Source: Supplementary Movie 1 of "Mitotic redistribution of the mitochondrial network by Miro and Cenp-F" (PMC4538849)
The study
The authors ask how mitochondria are distributed in human cells through the cell cycle, and study the mitochondrial outer-membrane protein Miro, the cytoskeleton-associated protein Cenp-F, and microtubules.

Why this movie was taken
It is the live-imaging companion to a figure panel on mitochondria and microtubules. The cells are human U2OS cells, described for that panel as synchronized in G2 with thymidine; no knockdown is mentioned for this movie. Red is mt-dsRed, a mitochondrial marker. Green is GFP-EB1 (doxycycline-induced), which marks the growing ends of microtubules as comet-like spots. Imaging was live at 37 °C, epifluorescence mode, 100x objective. The caption gives 300 ms per frame, while the methods say 400 ms, for at most 2 min. The file has about 400 distinct frames out of 800. No clock or scale bar is visible in the first and last frames. The first frame carries a white arrowhead added by the authors. The first and last frames look different, so the file may join several cropped clips; this is not stated.

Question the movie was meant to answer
How do mitochondria and growing microtubule ends behave relative to each other over time?

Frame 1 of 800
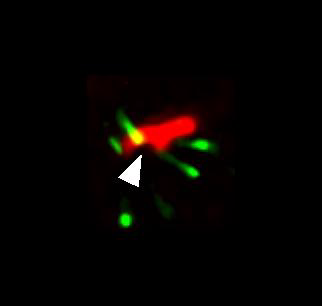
A human U2OS cell, described as synchronized in G2, is growing several microtubules around a short mitochondrion, labelled by mt-dsRed in this small crop. GFP-EB1 binds the newly added tubulin at growing plus ends, where the nucleotide state has not yet matured, and falls off as the lattice ages. Each comet therefore has a bright head at the tip and a fading tail over older polymer. Several comets here have heads pointing away from the upper side of the mitochondrion, downward or outward, so these microtubules probably grow from a shared direction, perhaps the centrosome.

In other work, mitochondria move mainly along the microtubule lattice, carried by kinesin and dynein through Miro and its adaptors. Miro also recruits Cenp-F, a protein that binds microtubules and accumulates in G2. The movie asks whether a mitochondrion can also be moved by the growing tip itself.

Right now one EB1 head overlaps the mitochondrion near its tapered end, at the authors' arrowhead, while the other comets lie beside or beyond it. Overlap in epifluorescence cannot separate attachment from a microtubule passing above or below. Attachment would predict that membrane and tip advance together; chance crossing predicts that the comet moves on alone.

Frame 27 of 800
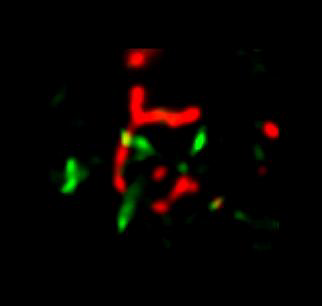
The growing microtubule tip and the mitochondrial membrane advance together, which favours attachment over chance crossing. The marked EB1 comet first slides across the mitochondrion to a small bulge already present on its underside. The bulge then lengthens into a thin branch in the comet's direction, with EB1 at or beside its leading end, while the mitochondrial body stays nearly in place. The tip therefore probably pulls out a local tubule. Neighbouring comets grow on without drawing membrane, so contact alone may not suffice.

EB1 then fades from the branch, suggesting that growth stopped, although the tip could have left focus or moved ahead. Extension soon ends, and the branch swings, thickens with mt-dsRed and loses about a quarter of its length. A tubule under membrane tension would do this once its pull weakens, though dynein or tilting could contribute; as most of it remains, something probably still holds it, perhaps the microtubule lattice. Miro-bound Cenp-F is a candidate linker, but it is unlabelled here, and a kinesin keeping pace with the tip remains possible.

The film then cuts to another mitochondrial network, where an EB1 spot overlaps a thin tubule; its shape is not a continuation of this event.

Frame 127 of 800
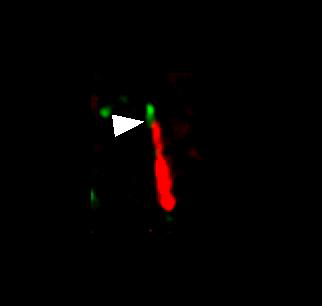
Growing microtubules can accompany displacement of a whole mitochondrion, not just a tubule. In the network, a marked comet first crosses an arm's flank; the membrane bulges toward it briefly and flattens as the comet leaves, so a short pull need not make a tubule. In a new clip, a short, separate mitochondrion then moves in two bouts. Its leading end follows one EB1 comet for about three quarters of its own length, stops when that comet veers away, and advances again, obliquely, when a second tip overlaps its front. Movement ends once EB1 passes ahead, although another bright comet lies alongside. The organelle covers more than its own length without stretching, so successive tips probably hand it on; being detached may lower its drag, and kinesin could contribute.

Another clip shows a longer mitochondrion. With EB1 at its upper end it shifts that way by about a sixth of its length, then slips back as EB1 dims. Its matrix marker is interrupted at one point, then continuous again, so this narrowing did not end in visible fission. The upper end, briefly swollen, is thin again, with a new EB1 comet just beyond it, brightest at the far end and so probably growing outward.

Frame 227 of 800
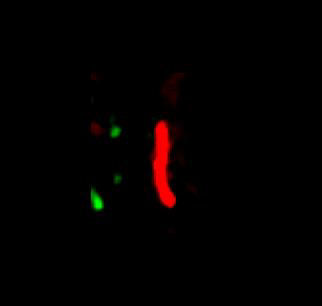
The growing tip does carry this mitochondrion outward, but the gain does not last. With a bright EB1 comet at its upper end, the organelle advances by about a fifth of its length; when EB1 dims, it slides back to where it started. Two further EB1 episodes at the same end bring advances of about a tenth and a sixth of its length, and each is lost again. Both ends usually move together, with only modest change in length. Advance in step with EB1 fits pulling by successive tips. Return fits an elastic anchor, dynein or a shrinking microtubule that stays attached, since shrinking ends can also pull membrane in a reconstituted system (PMC7090928). With no fixed landmark in view, some shared drift cannot be excluded.

Meanwhile the thin upper segment fills out with mt-dsRed and the organelle becomes more evenly wide, probably as matrix redistributes along a continuous mitochondrion. The lower end also bends.

EB1 is then mostly absent from the end, and the mitochondrion rests near its starting position. Spots that overlap its middle or lie beside its upper end do not displace it, so contact alone is not enough.

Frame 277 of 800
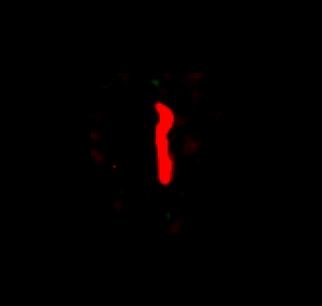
Growing microtubule tips now appear to tow this whole mitochondrion farther than before. EB1 returns to its upper end, at the authors' arrowhead, and the organelle advances by about a quarter of its length, beyond the reach of its earlier excursions. The lower end follows and its bend straightens while overall length barely changes, as expected if pull at the front is transmitted along the body. EB1 at the end brightens and dims several times while the advance continues, so several tips may take turns, or kinesin may carry the organelle between them. Because this same mitochondrion slid back after each earlier advance, size and drag alone cannot decide the outcome; longer coupling, or a release of anchoring, probably matters.

The partnership then ends. EB1 dims, and a comet next appears clearly ahead of the membrane, which has stopped. If it is the same tip, the linkage slipped while growth continued. The upper end then folds into a hook, probably through lost tension or a force from elsewhere. Contact at the tip followed by separation fits a reversible linker, such as Miro-bound Cenp-F (unlabelled here), although kinesin near the growing end is not excluded.

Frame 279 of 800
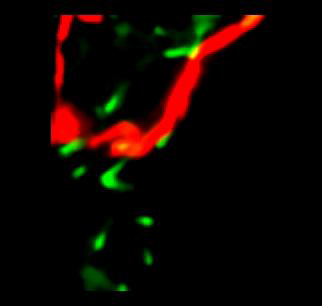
The film cuts to another region, so the hooked mitochondrion's fate is unknown and nothing here continues its movement. In this region, microtubules grow in rough alignment with a long, bent mitochondrion. Several EB1 comets near it have bright heads and fading tails that imply growth in the same general direction, toward the mitochondrion's forked end. More comets lie beyond that end, where no mitochondrion is visible, so microtubules extend past the mitochondrial network, probably toward the cell edge.

The forked end has a thin arm and a short, blunt stub with EB1 overlapping it, which makes the stub a candidate site for tip pulling. Two comets just beyond seem to meet at a V, probably separate microtubules converging or crossing. Other tips touch the mitochondrion's side and a bend, but a single moment cannot show coupling. If the stub's tip is attached, the stub should lengthen with its comet; if the microtubule is only crossing, EB1 should leave it behind.

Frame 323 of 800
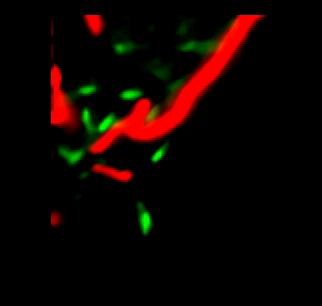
A short mitochondrial segment leaves the long mitochondrion's side behind a growing microtubule tip, rather than from the stub I had flagged. That stub reshapes as the forked end unfolds and shows no extension with its EB1, so it was probably a fold.

The EB1 comet at the mitochondrion's flank moves outward, and a thin branch follows just behind it. The branch then becomes a separate rod, either through fission of a pulled tubule or because a small mitochondrion lying alongside peeled away. The initially broad, stepped flank keeps the second option open; mt-dsRed, in the matrix, cannot show a remaining outer-membrane link.

Once free, the rod keeps its length and swings round a curved path, with EB1 repeatedly near its leading end. Several comets converge there, so it may be handed between tips or carried by a motor along a curved microtubule. It nearly stops while EB1 at its front is brightest, then moves on as that EB1 dims. Its speed therefore does not simply follow the tip signal, and a motor probably contributes to the later part, although a coupled tip slightly out of focus is possible.

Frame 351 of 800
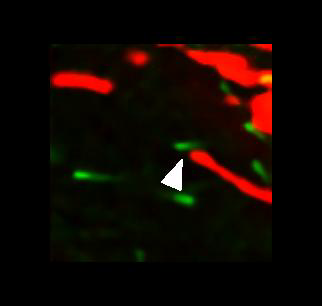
A growing microtubule tip again accompanies local extension of a mitochondrion, in a new clip; the freed rod's later path is not shown. A new arm emerges from the bend of a mitochondrion, where EB1 is at first faint, and so turns it into a fork. The arm lengthens quickly with EB1 beside its leading end, while the organelle behind stays put. Extension slows as the EB1 dims and moves slightly ahead, continues a little when EB1 brightens, then stops. After EB1 leaves the end, the arm loses about two fifths of its gain and becomes blunter. Like the first branch, it is thus only partly held, perhaps by the microtubule lattice, against membrane tension or dynein. During this shortening another EB1 streak moves out along the arm without extending it. EB1 spots also cross the neighbouring arm, which shortens, so contact alone is insufficient.

A further cut shows a thin mitochondrion pointing away from a denser network. The marked EB1 comet lies just beyond its tip, with its brighter end facing outward. Attachment predicts that both will advance, but this moment shows only proximity.

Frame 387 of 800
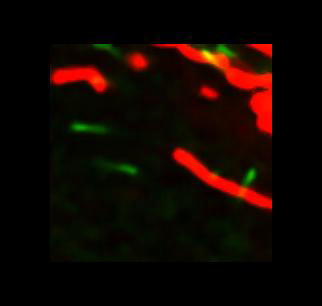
The attached-tip prediction is partly met: the mitochondrion's end advances behind the growing microtubule, then lets go. While EB1 stays just ahead, the organelle extends and straightens. When EB1 dims and the comet briefly slows, the membrane keeps creeping forward and narrows the gap; when the comet recovers, both move on. The membrane thus follows the tip's course without matching its speed. A loose linkage would do this, but so would kinesin on the new lattice: in a reconstituted system, membrane tubes can slide along the shaft and catch up with the growing end (PMC7090928).

The membrane then stalls while what appears to be the same comet grows away, so the linkage probably slipped before growth stopped. The end briefly holds its position, then rapidly loses more than half its gain as the body thickens and bends. This resembles elastic recoil of a stretched mitochondrion after a second hold fails, though dynein could pull it back. The earlier branches gave back less, so anchoring after release probably varies.

Other comets cross the shaft without drawing out a branch. Nearby, a faint EB1 tip meets a separate mitochondrion's end, which kinks inward, possibly pushed by the growing microtubule.

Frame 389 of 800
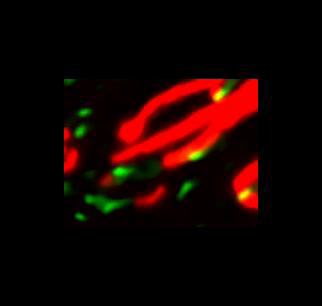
The film cuts to another region, so whether the recoiled mitochondrion settled or was pulled out again is unknown. Here, microtubules grow along a bundle of mitochondrial arms and on past their ends. The clearest EB1 comets have heads pointing the same way as the arms and tails trailing back toward the denser network. This shared polarity probably runs from the cell centre toward the edge, and it would also guide kinesin, so alignment alone does not show tip pulling.

Two contacts offer tests. One EB1 head sits on the end of a short stub between two arms; if it is coupled, the stub should lengthen with the comet. Another lies on the flank of the shortest arm, behind its blunt end, so it could draw out a side branch, engage the end on arrival or simply pass by. Small separate mitochondria lie near other comets and might be moved whole, given their probably lower drag. So far these are only contacts, with no visible displacement.

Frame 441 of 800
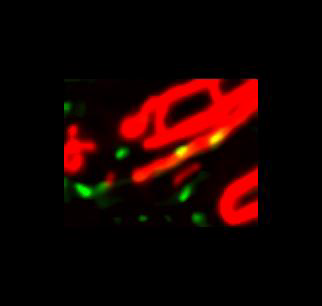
A growing microtubule tip accompanies extension of the shortest arm, so the flank contact became an end contact. The marked EB1 comet reaches the blunt end before the membrane advances. The end then narrows and moves outward, but more slowly than the comet, which keeps an almost steady pace as the gap widens. The linkage probably slips under load, although kinesin could carry the membrane along the newly laid lattice. The arm keeps this gain. A later marked EB1 spot travels to the rounded end, which narrows and moves out slightly, by about a fifth of the first gain, then rounds up again once EB1 leaves it. The same end thus responds strongly to one tip and only weakly and briefly to another, perhaps because it is anchored again or the coupling is weaker.

The flagged stub lengthens early into a bridge to the middle arm, as coupling predicted. A second bridge forms later without a clear EB1 leader; fusion and overlap look alike here. Meanwhile the middle arm shortens, and a small separate mitochondrion moves inward, against the comets. This argues against general outward flow and suggests dynein or recoil acting alongside tip pulling.

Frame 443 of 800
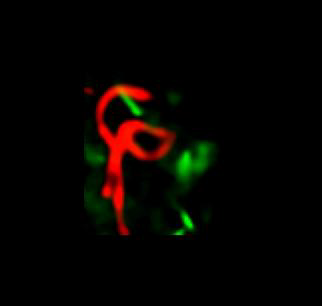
The film cuts again, so whether the shortest arm stays anchored is unknown. Here, a microtubule grows away from the bend of a hooked mitochondrial arm toward a neighbouring loop of the same branched network. Its EB1 tail overlaps the bend while its brighter head lies in the gap, so this tip has probably crossed the arm without drawing membrane along. It could still engage the loop ahead.

The loop's outer side is thin and comes to a corner, with faint EB1 along the edge leading there. A pulled tubule could leave such a point, but a fold would look similar, and fusion and overlap are again indistinguishable. Broader EB1 patches beyond the loop are probably out-of-focus tips. If a tip couples to the corner, the loop should stretch outward with it; if tips only cross, its shape should hold as EB1 passes. So far no displacement is visible.

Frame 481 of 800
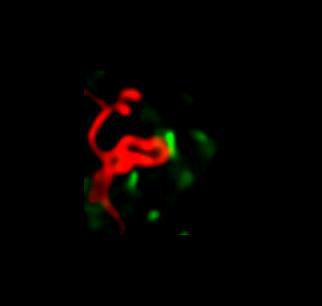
A growing microtubule tip draws a short tubule from the loop's lower outer side, rather than stretching the corner I had flagged. The comet that left the hook reaches the loop's near edge, crosses its opening and emerges from the far side, at the authors' arrowhead; it is probably the same tip throughout. A thin strand of membrane lengthens behind it. The comet then moves ahead while still bright, so the linkage probably slipped before growth stopped. The strand does not shorten at once: it keeps its length while a second, fainter EB1 spot appears at its end. When that spot also moves off, the strand shortens into a blunt stub, then a corner, and finally disappears into the rounded loop. A second tip may therefore have held the tubule briefly without extending it, and membrane tension or dynein could retract it once released.

Another comet passes the loop in a different direction without drawing a branch, so contact again does not suffice. Meanwhile the loop narrows, the hooked end folds into two lobes, and a thin tubule meets that arm; fusion and overlap remain indistinguishable.

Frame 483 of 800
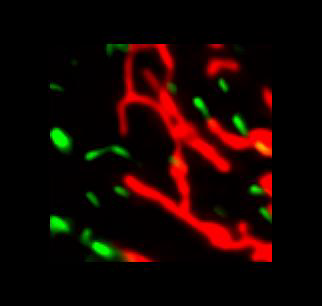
The film cuts to another region, so nothing here continues the loop's story. Microtubules grow largely in parallel through a branched mitochondrial network: most EB1 comets have heads facing the sparse side and tails trailing back toward the denser mitochondria. Many tips lie beyond the last mitochondrial ends, probably toward the cell edge. Several arms share this axis, but one blunt arm ends facing the opposite way, so a shared track direction does not by itself set where ends point.

Three free ends offer tests. A bright comet sits just beyond the lowest mitochondrion, its tail meeting the membrane; another leads the short curved arm beside the network; a third lies beside the long arm's end. If coupled, these ends should advance with their comets. EB1 also overlaps a swelling on the bridge between arms, where a side tubule could emerge or the tip could simply cross. The small knob on the lower arm has no clear EB1, so it might be a leftover pulled tubule or a fold. No displacement is visible yet.

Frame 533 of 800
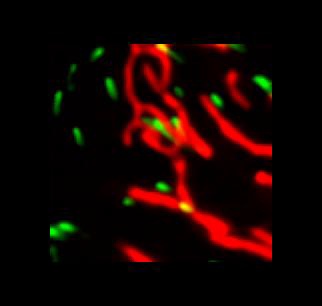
A growing microtubule tip draws a new side tubule from the bridge between arms, one of the sites I had flagged. The first EB1 spot leaves the swelling without taking membrane along. A second, marked comet then crosses the same place, and a thin branch lengthens outward with EB1 at its leading end. The swelling flattens as the branch emerges, so its membrane and matrix probably supplied the tubule. The same site thus yields to one tip but not another, which points to coupling rather than simple contact.

The comet then grows on ahead of the branch, which stops lengthening, so the linkage probably slipped before growth stopped. The branch largely keeps its length, then thickens and curves as mt-dsRed fills it. It is probably held by the lattice or another anchor. Two later comets pass beside it without extending it.

The long arm and the lowest mitochondrion do not advance with their comets. The short curved arm lengthens after its comet has gone ahead, so kinesin or straightening is likelier there. The small knob vanishes, probably reabsorbed or out of focus.

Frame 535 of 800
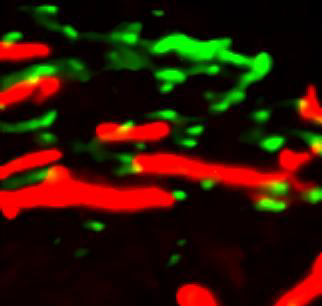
The film cuts to another region, so the new side branch's fate is unknown. Here microtubules grow mostly parallel to a set of thick, separate mitochondria. Where EB1 tails are clear, they trail in the same direction, so tips on this side probably share polarity. The large, continuous EB1 patch beside the mitochondria is too extended for one comet; it is probably many crowded tips or EB1 along bundled lattice, perhaps from high GFP-EB1 expression.

Several contacts offer tests. One comet touches the leading end of the thickest mitochondrion, and another has its head on a bump on that organelle's flank, where a side tubule could emerge. The long middle mitochondrion narrows at its far end into a faint strand reaching toward an EB1 spot, possibly a tubule already drawn out. At its opposite end, EB1 meets the membrane while apparently growing into it, so that tip could push, pass or engage. No displacement is visible yet.

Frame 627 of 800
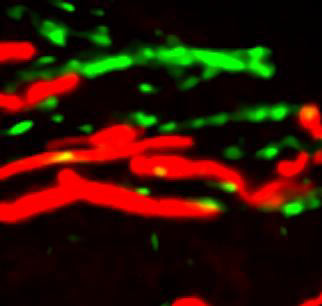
Growing microtubule tips accompany a long, staged extension of a thin mitochondrial arm that I had not flagged. The arm advances alongside the short mitochondrion, with EB1 at its end by the first arrowhead. A fine strand then runs out behind a small EB1 spot, but falls back when larger comets move ahead. EB1 reappears at the end twice more; the strand gains, loses some, then reaches farther than before. Successive microtubules may therefore relay the membrane, although kinesin could maintain or drive progress between comets. When EB1 is no longer at the end, the arm is thicker and somewhat shorter, but keeps most of its gain.

The thickest mitochondrion also advances, unevenly, with EB1 repeatedly at its leading end, so bulk alone does not prevent movement. Its flagged bump yields no tubule as EB1 leaves it. On the opposite flank, however, a short side stub grows out with no EB1 at its end, persists, then abruptly vanishes, so a growing tip is not needed for every protrusion. The middle mitochondrion's near end holds still as comets pass, arguing against pushing there, while its far end bends sharply. The short mitochondrion stays separate, then abruptly compacts with a faint trailing strand, probably recoiling or tilting.

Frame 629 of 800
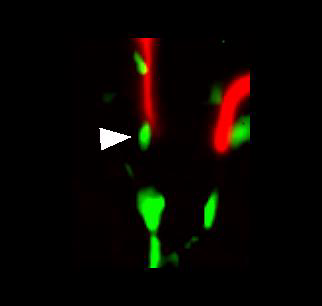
The film cuts again, so whether the extended arm keeps its gain is unknown. In this small region, a microtubule tip lies at the end of a thin, straight mitochondrion, at the authors' arrowhead. The mitochondrion's mt-dsRed fades near that end and veers slightly beside the comet rather than running into it. Its last stretch is therefore probably a very narrow tubule with little matrix, or it tilts out of focus. The marked comet's shape is too even to show its growth direction.

A second comet touches the shaft farther back, with its head toward the same end and its tail trailing away. If this microtubule follows the shaft, it could arrive as a second tip and test the relay idea.

The thicker, curved neighbour has EB1 on its flanks but none at its blunt end, a useful comparison. Large EB1 patches beyond both mitochondria are probably several crowded tips. Coupling predicts that the thin end will lengthen with its comet; so far there is only proximity.

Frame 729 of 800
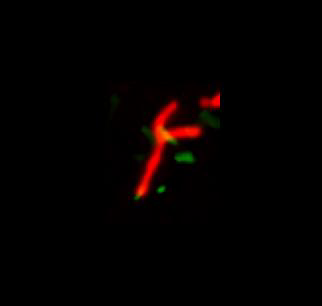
The thin mitochondrial end advances as predicted, but with a change of tip. The first comet dims beside it, a second EB1 spot appears on its other side, and the end moves out with this one while filling with mt-dsRed. Once EB1 lies clearly ahead, the end stops and draws back slightly. This supports a relay, although kinesin could carry the end between tips. The thicker neighbour also moves outward and acquires EB1 near its blunt end, so it no longer serves as a comparison without EB1, and shared motion is not excluded.

After a cut, an arched mitochondrion holds its lower end in place despite EB1 sitting there; that contact yields no lasting advance. Its flank then kinks toward a second marked EB1 signal, and a side branch emerges near there and keeps lengthening. EB1 is not clearly at the branch's leading end, and the signal's growth direction is ambiguous, so pulling may have started the branch while a motor sustained it.

As the branch forms, a gap opens in the upper arm and widens as that arm shortens toward the fork. This is probably fission followed by recoil, perhaps helped by tension, but mt-dsRed cannot exclude a remaining thin membrane link.

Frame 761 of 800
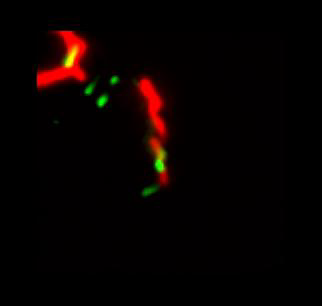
A growing microtubule tip again draws out the end of a mitochondrion, in a new clip of two parallel mitochondria. The end has already moved outward before a dim EB1 spot appears at it, so this tip cannot clearly be credited with the whole advance. EB1 then brightens and stays at or just ahead of the end while the front segment lengthens and thins. The wider rear changes less, so the pull is probably taken up by local stretching, though kinesin keeping pace is possible.

The leading comet then grows steadily away, still bright, while the end stops, retracts slightly and thickens evenly. The linkage therefore probably slipped before growth stopped, leaving the stretched end to relax and refill with matrix. An obliquely oriented tip near the end extends nothing visibly. The neighbouring mitochondrion's hooked end straightens but makes little net advance, and EB1 on its shaft draws no branch, arguing against strong shared flow.

The film then cuts to a beaded, kinked mitochondrion with EB1 over its thin far segment. Its faint gap could be constriction, fission or tilt; no displacement is visible yet.

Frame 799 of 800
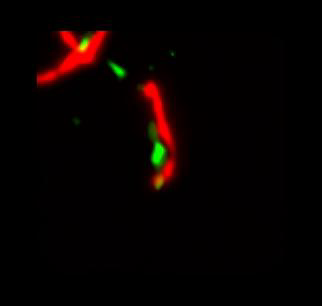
A growing microtubule tip appears to redirect the end of this mitochondrion sideways more than it lengthens it. EB1 first moves along the thin far segment and brightens at its end, where another tip seems to converge. The marked comet then turns off the mitochondrion's axis. The end bends after it and fills with mt-dsRed, so membrane and matrix probably follow the tip. EB1 shrinks and dims, advance stops, and the end stays hooked without springing straight, perhaps held by the lattice. A kinesin following the same curved microtubule remains possible.

The faint gap persists as a weak or absent matrix link, so constriction and completed fission remain unresolved. Other comets pass the flank without drawing branches, while the neighbouring network remodels into a crossing without a clear EB1 leader.

The movie closes with repeated tip-associated extension, bending and release, but also many ineffective contacts. This fits selective, reversible coupling; Miro-bound Cenp-F is a plausible linker, but the movie does not test it.

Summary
In these U2OS cells, GFP-EB1 marks growing microtubule tips as they pass among mitochondria labelled with mt-dsRed. Some tips appear to couple to the membrane, pull it, and let go. The clips are separate, so only frame numbers can order events. Assuming each image is shown twice, 50 file frames span roughly 8–10 s.

A tip first accompanies a local tubule, which then partly shortens (frames 1–27). A small mitochondrion moves in two bouts, each with its own comet (41–93). A longer one shifts outward with EB1 at its end and slides back, repeatedly (95–227), then travels farther and stops as a comet moves ahead (227–277). Later, a rod separates (279–323), arms extend and shorten again (325–387), and side tubules form and either shorten or persist (443–533). A long arm advances in stages with EB1 returning to its end (535–627). A branch forms as a gap opens nearby (649–729), and a final mitochondrion's end bends after a turning comet (761–799).

Many contacts do nothing. Release is followed by holding, slow relaxation or recoil, so tension and anchoring probably help decide the outcome.

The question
The movie answers this partly. Growing tips and mitochondria often move together: tubules, ends and whole organelles follow comets in direction and timing. The strongest cases are frames 1–27, 41–93 (movement stops and resumes with successive comets), 95–277 (repeated advances while EB1 is at the end) and 483–533 (one site yields to one comet but not another). Many contacts are unproductive, and comets often outrun the membrane while still bright, which fits selective, reversible coupling. Two cases weaken a tip-only account: the freed rod pauses when EB1 at its front is brightest and moves on as it dims (303–323), and a side stub forms without EB1 at its end (539–557).

The clips were probably chosen for such events, so frequency cannot be judged. Epifluorescence cannot prove attachment, kinesin on new lattice is not excluded (in other cells KIF5B pulls thin mitochondrial tubules, PMC7478960), and neither Miro nor Cenp-F is labelled or perturbed, so the linker is untested here.

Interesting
1. Mitochondria respond differently after tip release: one branch largely keeps its length (483–533), while others give back about a quarter (1–27), two fifths (325–349), more than half (351–387) or all of it (443–481). Lattice anchoring may oppose membrane tension or dynein. I am fairly sure of the difference, unsure of the cause. Test by labelling whole microtubules, inhibiting dynein, and severing held tubules with a laser.

2. A matrix gap opens and widens as a side branch forms nearby (649–729), and a rod separates beside a comet (279–323). Tip pulling might promote fission, as tensile force can elsewhere (PMC10998583), or a small mitochondrion might simply peel away. Confidence is low. Test with an outer-membrane marker and Drp1 imaging, with microtubule growth suppressed by low-dose nocodazole.

3. Movement resumes as EB1 reappears at the front of a small mitochondrion (41–93) and of a long arm (535–627), and the arm falls back between stages, so successive tips may relay them, perhaps with kinesin between. Confidence is moderate for the timing, low for the mechanism. Test by tracking ends with EB1 and lattice markers after kinesin-1 loss, or with Cenp-F that cannot bind Miro, which reduces mitochondrial spreading in U2OS cells (PMC6428352).

